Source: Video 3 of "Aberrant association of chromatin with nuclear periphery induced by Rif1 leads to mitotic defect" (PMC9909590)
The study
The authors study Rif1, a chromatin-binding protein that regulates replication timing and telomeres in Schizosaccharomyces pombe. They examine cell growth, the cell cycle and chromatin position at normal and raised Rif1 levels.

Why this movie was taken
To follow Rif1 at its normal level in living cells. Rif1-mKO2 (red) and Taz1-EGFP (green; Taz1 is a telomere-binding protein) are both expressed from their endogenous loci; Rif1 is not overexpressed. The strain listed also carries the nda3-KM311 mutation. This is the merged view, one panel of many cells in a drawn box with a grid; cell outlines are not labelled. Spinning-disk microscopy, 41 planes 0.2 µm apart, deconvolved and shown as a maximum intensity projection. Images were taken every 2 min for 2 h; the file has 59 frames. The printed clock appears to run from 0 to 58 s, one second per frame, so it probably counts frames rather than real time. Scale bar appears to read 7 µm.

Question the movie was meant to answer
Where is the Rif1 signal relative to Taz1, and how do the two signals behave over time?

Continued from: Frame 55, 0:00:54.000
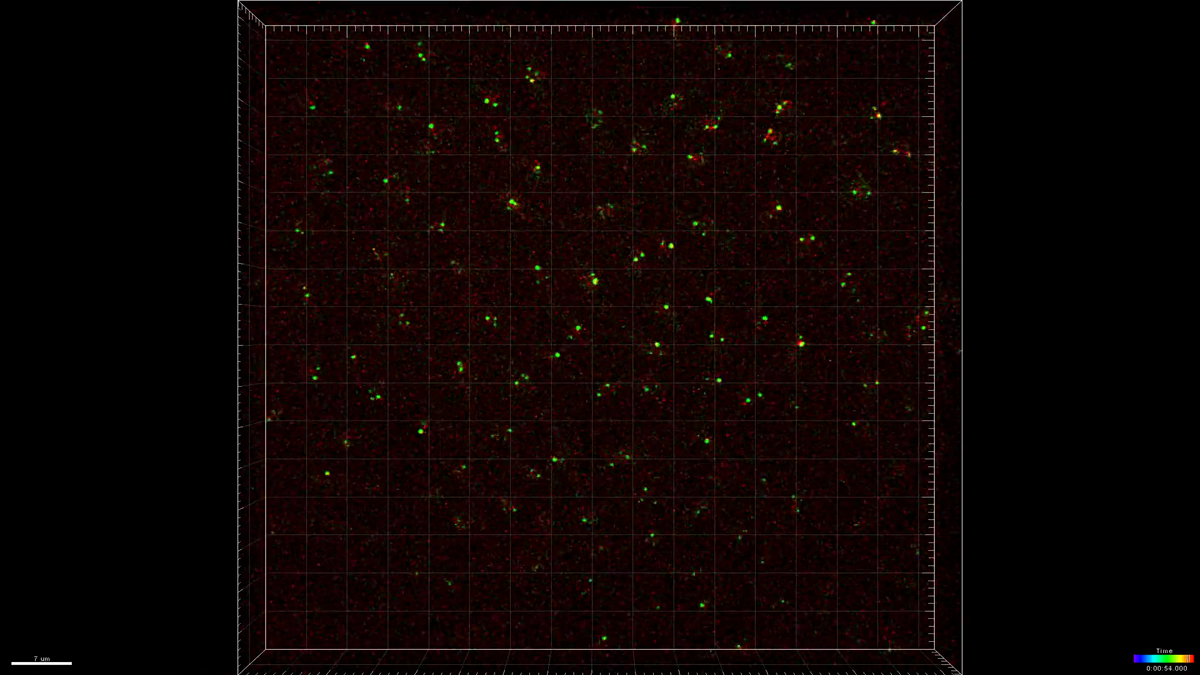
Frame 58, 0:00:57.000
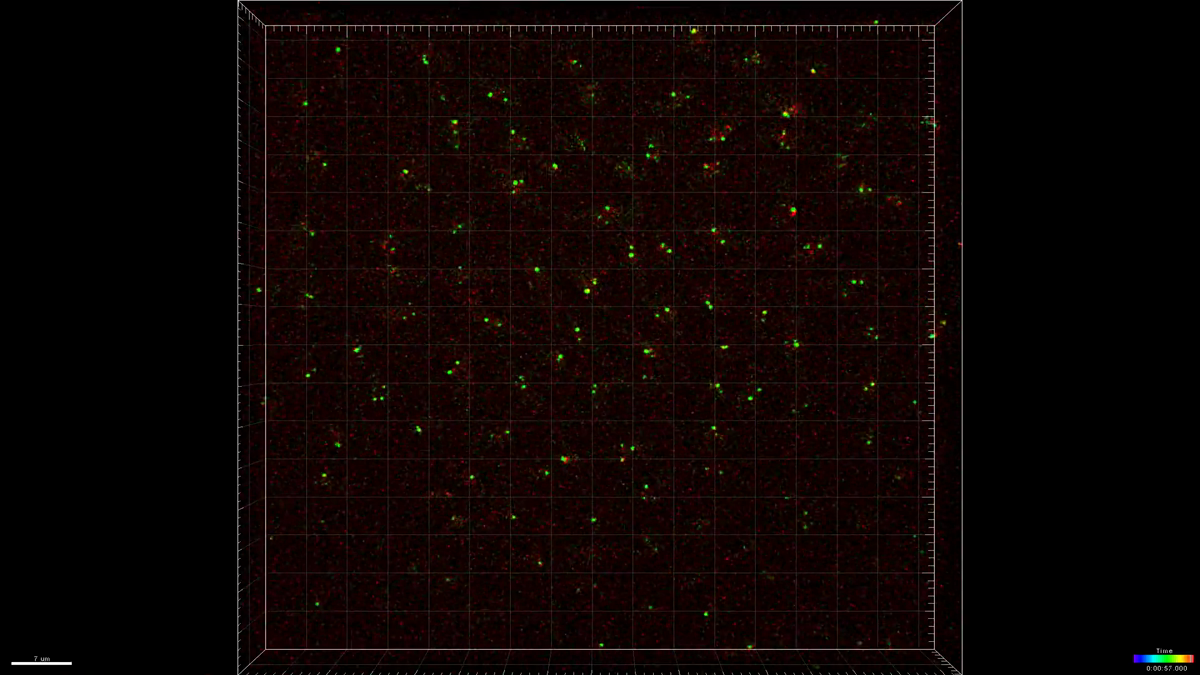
Telomere declustering again leads into chromosome segregation. Near the top, the nucleus that had become a dim granular patch holds that state for one interval, then separates into two Rif1- and Taz1-bearing masses about 3.5 and then 6 µm apart. At the stated sampling this is just over 1 µm/min, consistent with spindle elongation, and it confirms my suspicion of mitosis. Both sisters carry small Taz1 grains without a bright cluster, while Rif1 is barely above background. Just above them, another nucleus loses its bright foci to faint grains; two weak masses about 4 µm apart nearby may be its sisters, but displacement leaves this uncertain.

The nucleus above the centre instead regains Taz1 foci around Rif1 without elongating, so my declustering reading there now looks wrong.

Near the centre, one bright shared focus becomes two, just over 1 µm apart, probably by cluster separation or projection. The Rif1-dominated focus right of centre returns to Taz1 dominance, so that local excess of Rif1 was transient, or a depth effect.

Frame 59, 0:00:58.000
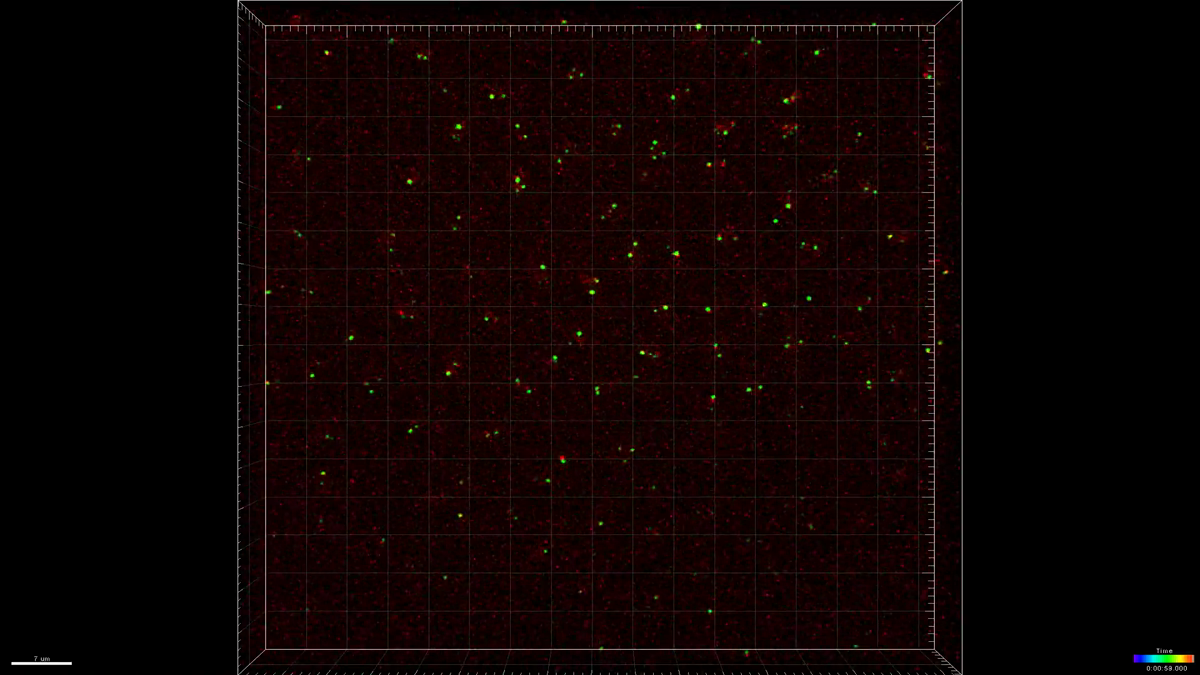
The nuclei near the top that had just segregated their chromosomes can no longer be identified. Their two granular patches are gone from where they were, and two compact Taz1 pairs lie about 7 µm apart on a different axis. One of these pairs sits within about 1–1.5 µm of a neighbouring nucleus's bright shared focus, so it probably belongs to that nucleus rather than to a sister. The other could be a sister with regrouping telomeres or a displaced neighbour, so mitotic exit cannot be claimed here.

Interphase-like clusters remain dynamic. Upper left of centre, a column of foci becomes one dominant focus, and right of centre a close pair becomes one compact focus with Rif1, consistent with merging or projection. Nearby, a single Rif1-rich focus is replaced by two Taz1 foci about 2.3 µm apart, probably separating along the envelope rather than in anaphase, since they stay bright.

Fine Taz1 grains drop out across the whole field, while the Rif1-channel background rises slightly. Because weak grains would be lost in any nucleus, crisper foci do not show telomere regrouping, and weaker haze does not show Rif1 loss. Rif1 remains visible at or beside many Taz1 foci.

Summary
Taz1 marks telomeres, which in most nuclei are held in one to four compact clusters, often at the edge of a Rif1-bearing nucleus. Rif1 is most concentrated at many of these clusters, with a weaker granular pool across the nucleus. Cells divide out of step. The first nucleus disperses its clusters at clock 1–2 and has separated its chromosomes by clock 4. Others follow at 8–20, 21–25, 29–31, 35–38 (the densest run), 41–45 and 56–57. In the best-followed cases, clusters break into small foci, a row forms, and two masses part at about 1 µm/min if sampling was every 2 min, stopping near 7–9 µm. This fits spindle elongation and argues against an nda3 arrest. Both sisters usually retain Rif1 and Taz1, and in some nuclei compact shared foci return. Several suspected declusterings never led to division. Visible Taz1 foci roughly double (about 65 to 130), through division and probably cells being pushed into view. Rif1 relative to Taz1 at the brightest foci halves within about the first 20 frames and then stays nearly level, with bleaching the likeliest cause.

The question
The movie answers the question partly. Rif1 lies at or beside many Taz1 foci, clearest at clock 0, 13 and 28, but also as a granular signal around them, so it is not restricted to telomeres. Both signals move with the nucleus, disperse together before segregation (2–7, 34–37), and generally travel to both sisters (6, 12–17, 22–25, 57). Compact shared foci then reappear in some nuclei (20–28). Rif1 loss or gain cannot be judged reliably: its background nearly vanishes at 14, fine Taz1 grains drop out at 58, bleaching is likely, and projection can create apparent overlap. The haze cannot be assigned to chromatin without a DNA or nuclear marker, and cell-cycle stage is only inferred. Which channel is Rif1 rests on the caption, since the paper's separate file named for Rif1 shows the channel treated here as Taz1.

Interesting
1. *Incomplete telomere dispersal.* One pair of sisters keeps fairly bright Taz1 foci (clock 17–20), while most others carry only faint grains. In other work, Taz1 foci rise to up to six as telomeres decluster before anaphase and to as many as twelve as sister telomeres part (PMC10662949). Telomeres may separate to different degrees between divisions. Confidence is low to moderate, since depth matters. Counting foci in 3D with spindle and envelope markers, with and without Rif1, would test this.

2. *Sister nuclei draw back after separating.* Pairs shrink from nearly 9 to about 7.5 µm (16–20), and from 8 to 6 µm (32–34). This could be nuclear repositioning after spindle breakdown. Confidence is moderate for the movement and low for its cause. Imaging tubulin and cell outlines, and removing microtubules after anaphase, would test it.

3. *Rif1-to-Taz1 balance differs between clusters and fluctuates.* A Rif1-dominated focus at 54 is Taz1-dominated again by 57, and a Rif1-rich spot lies between separating sisters at 19–21. Rif1 could exchange at individual telomeres, mark lagging chromatin, or vary with cell-cycle stage. Confidence is low, given noise, depth, bleaching and overlapping nuclei. FRAP, 3D ratio measurements with a cell-cycle marker, and swapped fluorophores would test it.

